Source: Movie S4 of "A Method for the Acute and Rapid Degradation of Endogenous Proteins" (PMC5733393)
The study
The authors develop a way to target native proteins inside mammalian cells, using antibodies together with the antibody receptor and ubiquitin ligase TRIM21. To treat many cells at once, antibodies are delivered by electroporation.

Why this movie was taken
It is a control for the delivery step. Mouse NIH 3T3 fibroblasts stably expressing mCherry-TRIM21 were taken up in suspension into a Neon pipette tip and either electroporated (right, labelled "electroporated") or not (left, labelled "mock"), then imaged live. The protocol's general settings are 1400 V, 20 ms, 2 pulses, followed by culture in serum-containing medium. The movie is greyscale; the bright signal is probably mCherry-TRIM21, but the paper does not state the channel. It is not stated whether antibody was included. One frame was taken every 15 min for about 70 h; the printed clock runs from 0.00 h to 70.25 h. No scale is given.

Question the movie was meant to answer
How do the shape, behaviour and number of electroporated cells compare with those of mock-treated cells over about three days?

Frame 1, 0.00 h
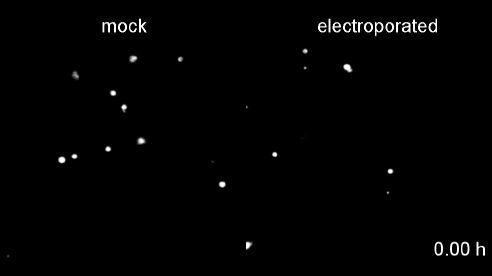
NIH 3T3 fibroblasts are adherent, motile cells. After being detached they round up, then normally rebuild integrin adhesions on the dish, spread by actin-driven protrusion, crawl and divide roughly once a day. These cells carry mCherry-TRIM21, a cytosolic ubiquitin ligase that binds antibody Fc and sends antibody-bound targets to the proteasome. Antibodies cannot cross the plasma membrane, so brief electric pulses are used to open pores in it. Those pores also let ions and ATP leak until the membrane reseals, and a cell that fails to reseal dies. The movie asks whether pulsed cells recover, spread and proliferate like cells handled identically but not pulsed.

At the start, cells in both groups are mostly compact and round, as expected of fibroblasts just out of suspension. A few mock cells are dimmer and broader or irregular, and one has a short protrusion, so attachment may be starting there. The signal, probably mCherry-TRIM21, varies between cells, reflecting differences in expression, thickness or both. About ten clear mock cells face about five electroporated ones, plus small faint specks that could be debris or weakly expressing cells. This unequal start could reflect seeding or early loss, so later growth should be judged relative to each group's own starting number.

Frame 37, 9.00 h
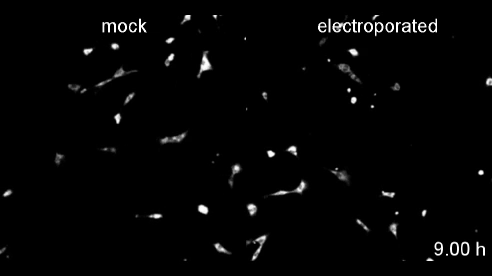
Both populations have rebuilt adhesions, spread and become motile, so most of the pulsed cells in view evidently kept or restored a working membrane and cytoskeleton. Mock cells flatten first: at 1.5 to 2 h the typical mock footprint is about a third to a half larger than the pulsed one. The difference is gone by 3 h, and the two groups then elongate together. In both, about half of the cells are clearly longer than wide by 4.5 to 6 h, probably as integrin adhesions anchor actin protrusions at one end and myosin pulls in the rear. Any delay from resealing and restoring ions and ATP therefore lasts only an hour or two, and part of it may simply reflect pulsed cells settling later. A few pulsed cells remain compact beside small bright fragments, perhaps injured or dying cells.

Cells dim as they flatten because they are thinner, so this need not mean TRIM21 loss. Darker centres in some fit a cytosolic protein kept out of the nucleus.

Numbers rise to roughly twenty per side, mostly by 1.5 h, too fast for division; cells were probably still settling. My initial count was therefore not a valid baseline.

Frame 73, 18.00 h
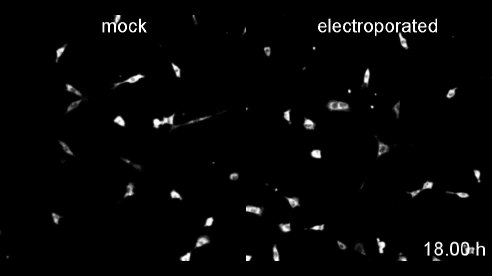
Both populations are now crawling, and the pulsed cells do not visibly lag. Electroporated cells form spindles and branched shapes with long thin processes, as mock cells do, then shorten and reshape within hours. This is what you would expect if actin protrusion, adhesion turnover and myosin-driven tail retraction all work. Repeated remodelling also needs sustained ATP, so most surviving cells have probably regained ion balance and metabolism.

One mock cell divides. It rounds into a sphere by 11.25 h, is a touching pair at 11.75 to 12 h, and after pressing back together separates into two cells by 13.25 h. This fits mitotic rounding, cleavage and daughters that crawl apart within about two hours. Other pairs are only meetings: a dim mock spindle crawls up to a compact neighbour at 13.5 h, overlaps it and leaves by about 15.25 h. Electroporated cells rise from about 20 to 25 while mock stays near 20. Cells crossing the field edges could explain this, so it does not show faster growth.

One large electroporated cell shows two dark ovals, probably nuclei: binucleate, or two cells pressed together. Nearby specks have not moved since 9 h, supporting debris or dead remnants.

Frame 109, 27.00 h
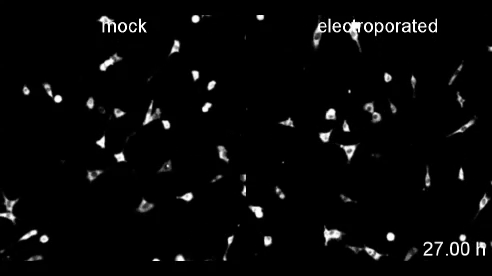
Cells in both groups are now visibly dividing, about a day after plating, so at least some pulsed cells have restored the growth and DNA replication that division requires. A pulsed cell gives the clearest example: it is a sphere at 20 to 20.5 h, two-lobed at 21 h, a linked pair at 22 h and two separate, spreading cells by 23 h. Loosened adhesions and cortical actomyosin would round it, and an actomyosin ring would then pinch it in two. Other pulsed spheres follow, one becoming a pair at 27.25 h, just after this interval's end in an otherwise similar sequence to a pair formed at 26.5 h. In mock, touching round pairs, probably daughters, are frequent at 22.5 to 24 h.

Visible cells reach roughly 30 per side, from about 20 mock and 25 electroporated. Mock has caught up, but migration across the edges prevents a reliable rate comparison.

One electroporated cell dies. It retracts by 21 h, leaving beaded threads, and stays a small sphere from 22 to 26.5 h. By 26.75 h almost all its fluorescence is gone, leaving faint fragments. Loss of a cytosolic protein within 15 min fits membrane rupture after a prolonged rounding, as in late apoptosis or a failed mitosis; one case cannot implicate the pulse.

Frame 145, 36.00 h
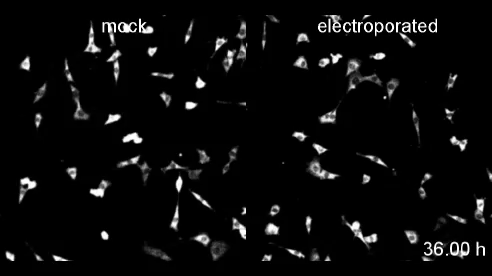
Cell division is now visibly expanding both populations, and divided pulsed cells respread, so mitotic machinery and adhesion appear to work after membrane poration. In the electroporated group, two isolated spheres at 34.5 h become closely linked pairs, one by 34.75 h and the other by 35.25 to 36 h. Another pulsed sphere at 33 h is a pair at 33.25 h and two well separated cells by 33.75 to 34 h. In mock, two rounded cells joined by a narrow neck at 33 h fit late cytokinesis, when an actomyosin ring has pinched the cell nearly in two. By 34.5 h two separate, irregular cells with darker centres lie nearby, probably the daughters, with nuclei re-formed and adhesions returning.

Counts rise from about 30 per side to roughly 45 mock and 40 electroporated. That gap is within what counting error and migration could produce. Rounded cells appear throughout the interval, so division is spread over many hours rather than synchronised. I see no clear wave of death, which argues against widespread delayed damage from the pulse so far.

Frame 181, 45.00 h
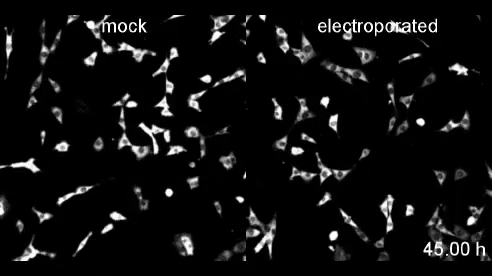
Both populations keep proliferating, and divided cells return to crawling quickly, so pulsed cells show no general delayed cell-cycle block nearly two days after poration. In mock, two compact round pairs at 40.5 h give way by 42 h to separate, dimmer cells with dark centres, so daughters probably re-form nuclei and rebuild adhesions within about 1.5 h.

One pulsed division probably fails at its last step. A spindle rounds by 41 h, is a round pair at 41.5 h and two bodies with a nucleus each at 42.5 h. The bodies then rejoin at 42.75 to 43 h, and a single flat outline with two adjoining nuclei remains at 45 h. A cleavage furrow that regressed before abscission would give such a binucleate cell; one daughter lying over the other could look similar.

Roughly 55 cells are now visible on each side, up from about 40 to 45. As density rises, cells touch more often, forming chains and clusters. These remain dynamic: a compact mock cluster at 42 h has loosened into elongated cells by 45 h. Contacts are probably transient, and open dish remains. An electroporated cell has been a sphere since 42.75 h without cleaving, which is long for mitosis here and suggests mitotic delay or stress.

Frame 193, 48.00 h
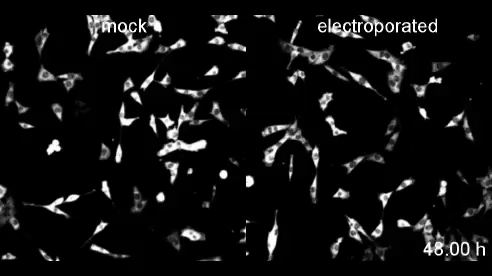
Pulsed cells are still completing division two days after poration, with no sign of a general delayed arrest. One electroporated spindle rounds up between 46 and 46.5 h, cleaves by 46.75 h, is elongating by 47.5 h, and by 48 h is two irregular, linked bodies. This fits mitotic rounding, cytokinesis and early respreading within about 2 h. The electroporated sphere noted at 45 h behaves differently: it stays round until about 47.25 h, then slowly elongates as one small, bright cell with no cleavage. More than four hours of rounding without daughters suggests mitotic slippage or a stressed, poorly attached cell. In mock, two adjoining round bodies at 47.5 h become a three-lobed cluster by 48 h; one of two neighbours may have divided, but blebbing or abnormal division is possible.

Both populations also keep reorganising their contacts. A mock chain breaks apart within half an hour, while other cells join end to end. Electroporated cells similarly gather into a branched, radiating group by 47 h, probably through crawling and transient adhesion. Roughly 55 to 60 cells are visible per side, little changed given overlap and migration across the edges.

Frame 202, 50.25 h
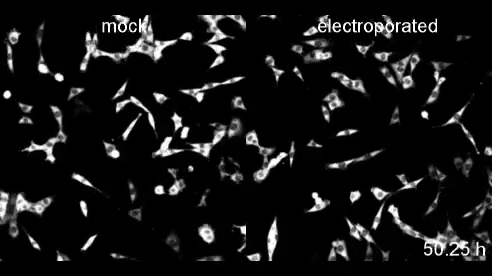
Pulsed and mock cells are both still cycling and respreading beyond two days. In the electroporated group, a bright spindle rounds into a sphere by 48.75 to 49 h beside a second spindle. By 50 to 50.25 h a chain with three dark nuclei occupies their place, as expected for two new daughters pressed against that neighbour.

The pulsed cell that failed to cleave earlier now blebs: by 49 h it throws out several short, bright knobs, which persist until 50 h, and at 50.25 h it is a smooth sphere again. Blebbing comes from an actomyosin cortex that contracts and detaches from the membrane, and after such long rounding it suggests abnormal mitotic exit or early death.

In mock, the three-lobed cluster flattens from 48.5 h and joins a neighbour, extending several arms by 49.5 to 50.25 h, so terminal blebbing is unlikely there. A nearby sphere becomes lobed at 48.5 h and thins out, and by 50 h two linked bodies lie beside a slender neighbour that was already there. Division followed by rapid spreading is likely.

Contacts remain transient. The radiating electroporated group breaks up after 49 h and a compact island loosens, while mock cells link into chains. Roughly 60 cells per side remain comparable.

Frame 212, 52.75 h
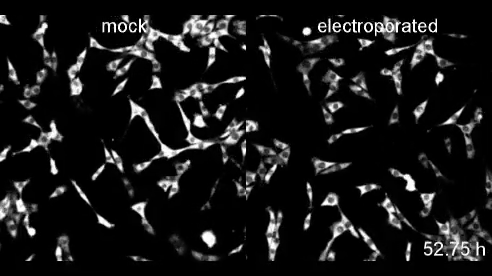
Cell-cell contact is now organising the mock cells more strongly, while pulsed cells assemble and dismantle similar groups. Several short mock cells link up by 50.75 h and stretch into a narrow strand by 51.5 h. A neighbouring pair joins the chain below by 52 h, and the network still holds at 52.75 h. Straight, thin links suggest actomyosin tension transmitted through contacts, perhaps N-cadherin junctions as in other fibroblasts, but overlapping processes could look the same.

Among electroporated cells, a compact edge cluster flattens by about 51 h, and its nuclei become easier to distinguish. A large bright spindle gives way after 51.5 h to parallel strands with several dark nuclei, either division or the separation of aligned cells. The pulsed cell that had blebbed stays a sphere until it touches a neighbour at 51 to 51.25 h, and from 51.5 h only one elongated cell with one visible nucleus is left there. It has been engulfed, fused, lysed or hidden above its neighbour; the movie cannot say which.

One unusually large mock cell, which shows two dark nuclei at 50.25 h, contracts and brightens until they no longer show. Being thicker would hide them, so this need not be mitosis. Roughly 60 to 70 cells per side gives no clear difference.

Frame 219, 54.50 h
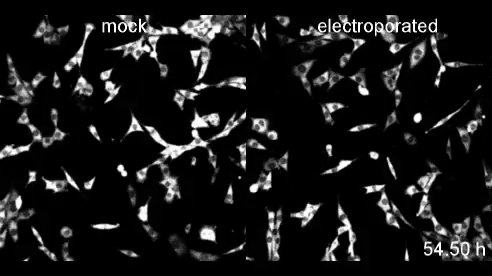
Mitosis continues in both populations, and the timing looks similar more than two days after the pulse. In mock, a bright oval cell at 54 h rounds into a sphere by 54.25 h and is a touching pair at 54.5 h, fitting quick cleavage by the actomyosin ring. Among electroporated cells, a sphere near the edge at 52.75 h is a pair by 53.0 h. Another pulsed cell loses its visible nucleus at 53.5 h, is a sphere at 53.75 h, two linked bodies at 54 h and part of an angular, spreading group with its neighbours by 54.25 h, so adhesions probably re-form within half an hour.

The mock network partly comes apart. One thin link lets go by 53 h and recoils into a short body, as expected if the strand was under tension. Later the long arm separates from its end cell while the rest shortens and thickens, so these contacts are still reversible.

The large mock cell stays bright but becomes more angular without dividing, and its two nuclei show again from 53.75 h, so it was never in mitosis. A newly lobed, grainy mock cell could be blebbing during division or dying. I see no clear difference in numbers.

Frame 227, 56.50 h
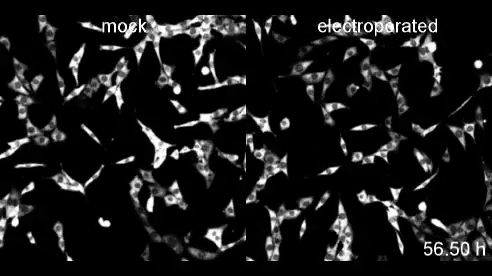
Mock and pulsed cells are both still running mitosis on a similar schedule. In mock, an isolated spindle becomes a sphere by 55.5 h and is two-lobed by 56 to 56.5 h, so rounding through probable cleavage takes about an hour. Among electroporated cells, a sphere at 54.5 h becomes a pair by 54.75 h and elongates by 55.25 h. Another spindle rounds up between 55.75 and 56.25 h, probably entering mitosis.

The mock network fails: after 54.75 h its long arms detach or retract into a bright mass, leaving small bodies along a thinning link. By 56.5 h the mass is re-extending, so this looks like contractile recoil and new protrusion, not death. The small bodies could be cells or retraction fragments.

The grainy mock cell I thought might be dying gives way by 55.25 h to flatter cells with probable nuclei, favouring division. The large mock cell flattens and keeps two nuclei side by side, as it has since before 50 h, so it is probably binucleate, perhaps from incomplete cytokinesis before it was first seen. Cell numbers remain comparable.

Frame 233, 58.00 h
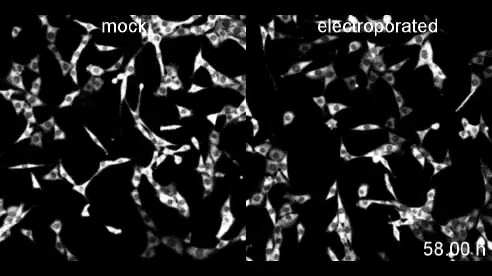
Mock cells again show how quickly fibroblasts divide and re-attach. One short bright spindle rounds up by 57.0 h, is two bodies at 57.25 h, and by 57.75 to 58 h both have flattened against a neighbouring cluster. The two-lobed mock cell from 56.5 h elongates and gives way to two separate bodies, probably daughters crawling apart.

The retracted mock mass re-extends, opening into a branched strand with several nuclei and linking to cells below. It was therefore several living cells pulled together, and its contacts can rebuild within about an hour. The large mock cell stretches into a spindle but keeps at least two nuclei, supporting binucleation, though tightly aligned cells remain possible.

Electroporated cells remodel similarly, with neighbours drawing into a bright, many-armed group. The isolated sphere is gone after 57 h, probably respread, but I cannot trace daughters. Another pulsed pair becomes a lobed cluster, either dividing or blebbing. Numbers remain broadly comparable.

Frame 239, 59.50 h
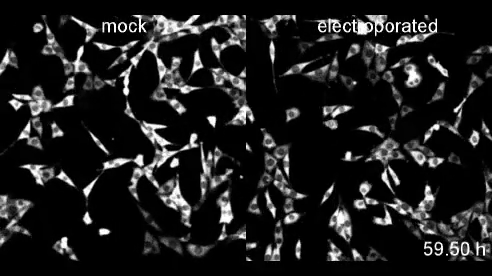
Division continues on both sides, but one pulsed cell attempts a multipolar division. Before rounding, at 58.0 h, this large cell already holds two abutting nuclei. They fade from view at 58.25 h and it is a sphere by 58.5 h. At 59.0 h it pinches into three lobes, at 59.25 h it is a single mass again, and at 59.5 h it is broad with one nucleus at one end and two at the other. A three-poled spindle in a cell with doubled chromosomes and centrosomes would do this; in 3T3 cells made tetraploid by blocking cytokinesis, about 15 to 18% of mitoses are multipolar (PMC3208627). The lobes then seem to regress rather than separate. One case cannot implicate the pulse, especially as mock contains a probable binucleate cell.

In mock, a spindle withdraws its long tail between 58.75 and 59.0 h, becomes a sphere at 59.25 h and is two linked bodies at 59.5 h, fitting adhesion loss, mitotic rounding and cleavage. Another mock cell rounds and becomes lobed, perhaps also dividing.

The pulsed many-armed group loosens into flatter cells, while mock neighbours gather around a shared centre, so contacts remain reversible. Numbers still look comparable.

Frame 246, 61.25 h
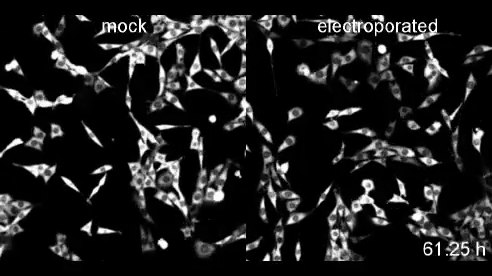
Mitosis and respreading continue in both groups. One mock spindle runs the sequence unusually fast: it shortens into a compact body at 60.75 h, is two linked bodies at 61.0 h and two slender spindles end to end at 61.25 h. Its daughters evidently re-elongate while still joined, perhaps by a midbody bridge. Another mock cell rounds by 60.5 h and stays spherical, so it is probably in mitosis, though death is possible.

A pulsed cell leaves rounding abnormally: a sphere from 60.5 to 61.0 h, it respreads by 61.25 h as one body with at least two dark, probable nuclei and no cleavage seen, which suggests nuclear division without cytokinesis. Another pulsed cell becomes spherical as it does so. The large pulsed cell that pinched into three spreads into a broad crescent by 60.0 h. By 60.5 h a constriction sets one nucleus apart from the other two, but by 61.25 h the parts have run together again, which favours furrow regression.

Mock links give way too: one breaks by 60.0 h, another thins to a thread and parts by 60.5 h, while nearby cells draw into a compact island. The pulsed radiating group instead stretches into a band of aligned cells, probably guided by contact. Numbers remain comparable.

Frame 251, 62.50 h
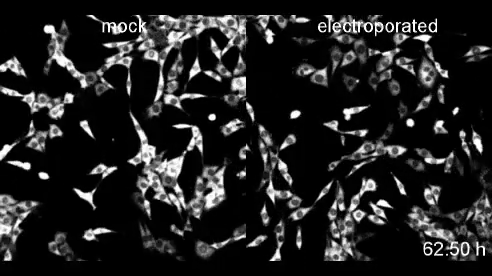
The pulsed cell that pinched into three lobes has kept everything in one body: by 62.0 to 62.5 h it is a single large, rounded cell with three separate nuclei. All cleavage furrows have evidently regressed, so a multipolar mitosis has produced a multinucleate cell that is alive and spread.

Ordinary divisions continue around it. A pulsed spindle trailing a long, thin process becomes a sphere by 61.75 h, leaving only a remnant of the tail, and is two-lobed by 62.25 to 62.5 h. This fits adhesion loss, mitotic rounding and cleavage within an hour. The pulsed sphere noted at 61.25 h becomes lobed by 61.75 h and has spread by 62.5 h, so it was probably dividing too. Two flatter pulsed cells then brighten, round up and lose their visible nuclei, suggesting mitotic entry.

In mock, another sphere gives way by 61.75 h to a dim, flat group with dark nuclei, probably respreading daughters. The sphere present since 60.5 h remains unchanged, longer than most divisions here, so mitotic delay or death becomes more likely. The end-to-end mock daughters crawl apart and each meets a neighbour, still joined by a thin thread at 62.5 h, probably a stretched midbody bridge. Mock now fills slightly more of its field than pulsed cells do.

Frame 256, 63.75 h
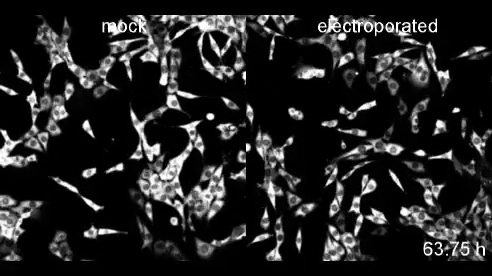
Both pulsed cells that had just rounded up go through mitosis, but only one separates cleanly. One cleaves by 63.0 h and is elongated, with nuclei visible, by 63.75 h, so segregation, cytokinesis and nuclear re-formation take about an hour nearly three days after poration. The other, which had a single nucleus when flat, is a sphere at 62.75 h and lobed at 63.0 h. From 63.25 h it is a compact body with only a shallow cleft, and at 63.75 h nuclei have re-formed but the halves have not parted. Its cleavage is slow or failing. A third pulsed cell, with one nucleus, rounds beside its multinucleate neighbour and is two-lobed at 63.25 h. By 63.75 h its lobes are pressed against that neighbour.

Mock cells keep exchanging contacts. Neighbours join end to end into a very long strand by 63.0 to 63.25 h, which then frees one end and shortens, as expected under actomyosin tension. Elsewhere, a spindle retracts its tail into a bright, compact end by 63.5 h, while a dim neighbour extends to bridge two chains.

The persistent mock sphere still has not cleaved after more than 3 h, so mitotic arrest or death is more likely. Numbers remain broadly comparable.

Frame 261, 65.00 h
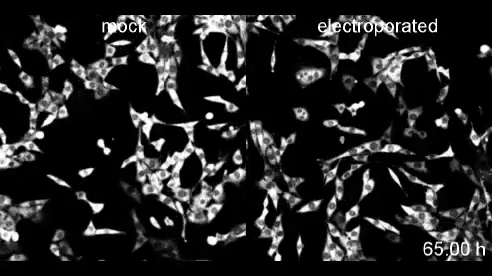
Mitosis is still running to schedule in most cells of both populations. One isolated mock spindle shortens, is a sphere by 64.25 h, becomes two-lobed at 64.5 h and is two linked bodies by 65.0 h, so rounding and cleavage again take about an hour. Pulsed cells match this: one near the dense band is a linked chain of round bodies at 64.5 h and has elongated by 64.75 h, while another rounds up at 64.5 h and is lobed at 64.75 h.

Two other pulsed divisions do not finish cleanly. The cell with the shallow cleft smooths over by 64.75 h into one body holding at least two nuclei, so its furrow has regressed. The two-lobed cell beside a multinucleate neighbour joins it in a smooth oval with about four dark nuclei. These could be one merged cell or two pressed together.

The persistent mock sphere remains uncleaved, now over 4 h after rounding, so arrest or death is increasingly likely.

Mock contacts keep remodelling: one bridge releases and its cell becomes a spindle, a neighbouring arm links up, and the dense sheet opens into strands, probably pulled apart by crawling and tension. Numbers remain broadly comparable.

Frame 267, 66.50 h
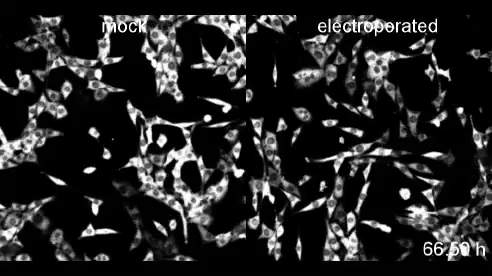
Mitosis continues in both groups, and the mock pair from 65.0 h now shows a late step: its two daughters have crawled several cell widths apart by 66.5 h, apparently still joined by a thin thread. This is probably a midbody bridge awaiting abscission, or a stretched retraction fibre. One pulsed cell goes from bright spindle to compact oval at 65.75 h, is lobed at 66.0 h and is re-extending by 66.5 h, again fitting division within an hour.

Two other pulsed cells look less ordinary. One has stayed compact with a knobbly surface since 65.75 h. Nearby, a flat patch contracts by 66.25 h into a bright, spiky mass. Blebbing during division, contraction that leaves retraction fibres, or early death could each explain these.

The large pulsed oval tapers, and from 66.0 h a dark slit runs between its nuclei, so it is probably two cells pressed together rather than one. Each half still seems to hold more than one nucleus. The pulsed cell whose furrow regressed stays one body with its nuclei together. The persistent mock sphere is still uncleaved after 6 h, so arrest or death remains likely. Numbers remain broadly comparable.

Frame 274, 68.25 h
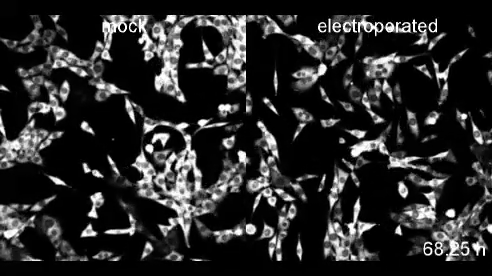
Mock and pulsed cells are still recovering from rounding and dividing, and several cells I suspected of dying turn out to be viable. In the electroporated group, the knobbly cell smooths into a spindle with a dark, probable nucleus by 68.25 h. The spiky mass reopens into a flat patch with several nuclei, so its contraction was reversible. In mock, the persistent sphere touches the adjacent strand at 66.75 h, becomes angular by 67.0 h and stays in the strand as a tapered body, all without cleavage. Death is therefore less likely; mitotic slippage or prolonged non-mitotic rounding are possible.

An isolated mock spindle is round by 66.75 h, a pair at 67.75 h and two separate, re-extending cells by 68.25 h. The gap inside the dense mock sheet narrows to a slit, probably as cells crawl inward and tension draws its sides together. A long pulsed strand shortens into compact bodies.

The large pulsed oval opens along its slit into two cells, each apparently with two or more nuclei, so multinucleate neighbours and not one giant cell made it up. A sphere appears beside them, probably a third cell entering mitosis. Numbers remain broadly comparable.

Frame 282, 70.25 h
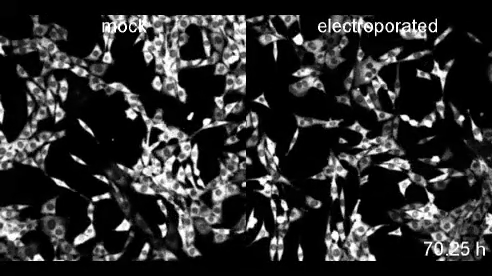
At nearly three days, cells in both groups are still dividing. One mock cell shows the tempo: it loses its visible nucleus as it rounds by 69.0 h, is two bodies at 69.25 h and two cells with nuclei by 69.5 to 70.0 h. Pulsed cells do the same, one going from a sphere at 69.5 h to a pair at 70.0 h and a short chain at 70.25 h. The bright mock pair also flattens, with nuclei re-formed, by 69.0 h. The gap in the mock sheet keeps closing, while strands elsewhere separate, probably through crawling and contractile tension.

The pulsed cell whose three-way division failed at 59 h is still alive: it flattens into a broad, angular cell with its three nuclei clustered, and has not divided again. Multinucleation is therefore compatible with survival for at least eleven hours. The pulsed sphere beside another large cell elongates by 69.0 h and is lost from view by 69.25 h, its fate unresolved.

Starting from about twenty, each side now holds roughly a hundred or more cells, but mock is denser, with labelled cells covering about 30% more of its field. Poration thus probably left survivors able to spread and divide, with perhaps a modest shortfall in growth. Losses before imaging, edge migration, a single field and uncertain antibody content limit that conclusion.

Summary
Detached NIH 3T3 fibroblasts rebuild adhesions, spread by actin protrusion, crawl and divide. Electroporation adds a need to reseal the membrane and restore ions and ATP. Cells begin round at 0 h, and each side holds about twenty by 1.5 h, probably through settling. Pulsed cells cover less dish per cell at 1.5 to 2 h, but match mock by 3 h, and about half of each group is elongated by 4.5 to 6 h. The first clear divisions come at 11.25 to 13.25 h in mock and 20 to 23 h in pulsed cells, and many follow in both. Closely followed cells often go from rounding to cleavage within an hour, then respread with nuclei visible again. Roughly 55 cells occupy each side at 45 h and a hundred or more at 70.25 h. As density rises, cells form strands and clusters that tighten, break and re-form, probably through crawling, changing adhesion and actomyosin tension. The dark nuclei throughout fit a mainly cytosolic signal, probably mCherry-TRIM21.

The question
Surviving pulsed cells look and behave much like mock cells: similar shapes after the first hours, similar motility, and division at a similar tempo. Isolated mitotic-looking spheres are about as common in both (roughly 1.5 per frame in mock and 1.25 in pulsed after 24 h). Labelled area is equal at 1.5 h, larger in pulsed at 18 h, equal again at 45 to 48 h, and about 30% larger in mock at 70.25 h. A modest late growth deficit after the pulse is possible, but area also reflects spreading and brightness, and cells cross the edges. I saw one clear pulsed death (rupture at 26.5 to 26.75 h) but no wave of death or lasting arrest. The movie answers well for visible survivors and only partly for electroporation overall: losses before imaging are unseen and there is one field per condition. If antibody was absent, its effects are untested; TRIM21 function is not measured here.

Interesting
1. Several pulsed divisions end with more than one nucleus in a cell. A pair rejoins at 43 h; a binucleate cell pinches into three at 59.0 h and is one trinucleate cell from 62 to 70.25 h; another cell's furrow regresses by 64.75 h. Mock shows one clear binucleate cell (45 to 58 h), though its crowded sheets are harder to read. Failed cytokinesis is likely in the three-lobed case, and tetraploid 3T3 cells are known to divide multipolarly (PMC3208627). Whether the pulse contributes is open: pulsed membranes can fuse when cells touch (PMC11584437), and one large pulsed cell already shows two nuclei at 18 h, but pre-existing polyploidy would look the same. Test with DNA and membrane markers, two-colour mixing before the pulse, and blinded scoring of replicate fields.

2. Mock strands recoil when links release (53 to 56.5 h), then rebuild within about 1.5 h. Contacts may carry actomyosin tension, though tail retraction could contribute. Confidence is moderate. Laser-cut the links, inhibit myosin II and image N-cadherin.

3. A few cells stay round for hours without cleaving and then respread: a pulsed cell from 42.75 to 47.25 h, which later blebs and vanishes against a neighbour at 51.5 h, and a mock cell from 60.5 to 66.5 h, which joins a strand. Mitotic slippage or non-mitotic detachment could explain both. Confidence is low. Image chromosomes and cyclin B in such cells.

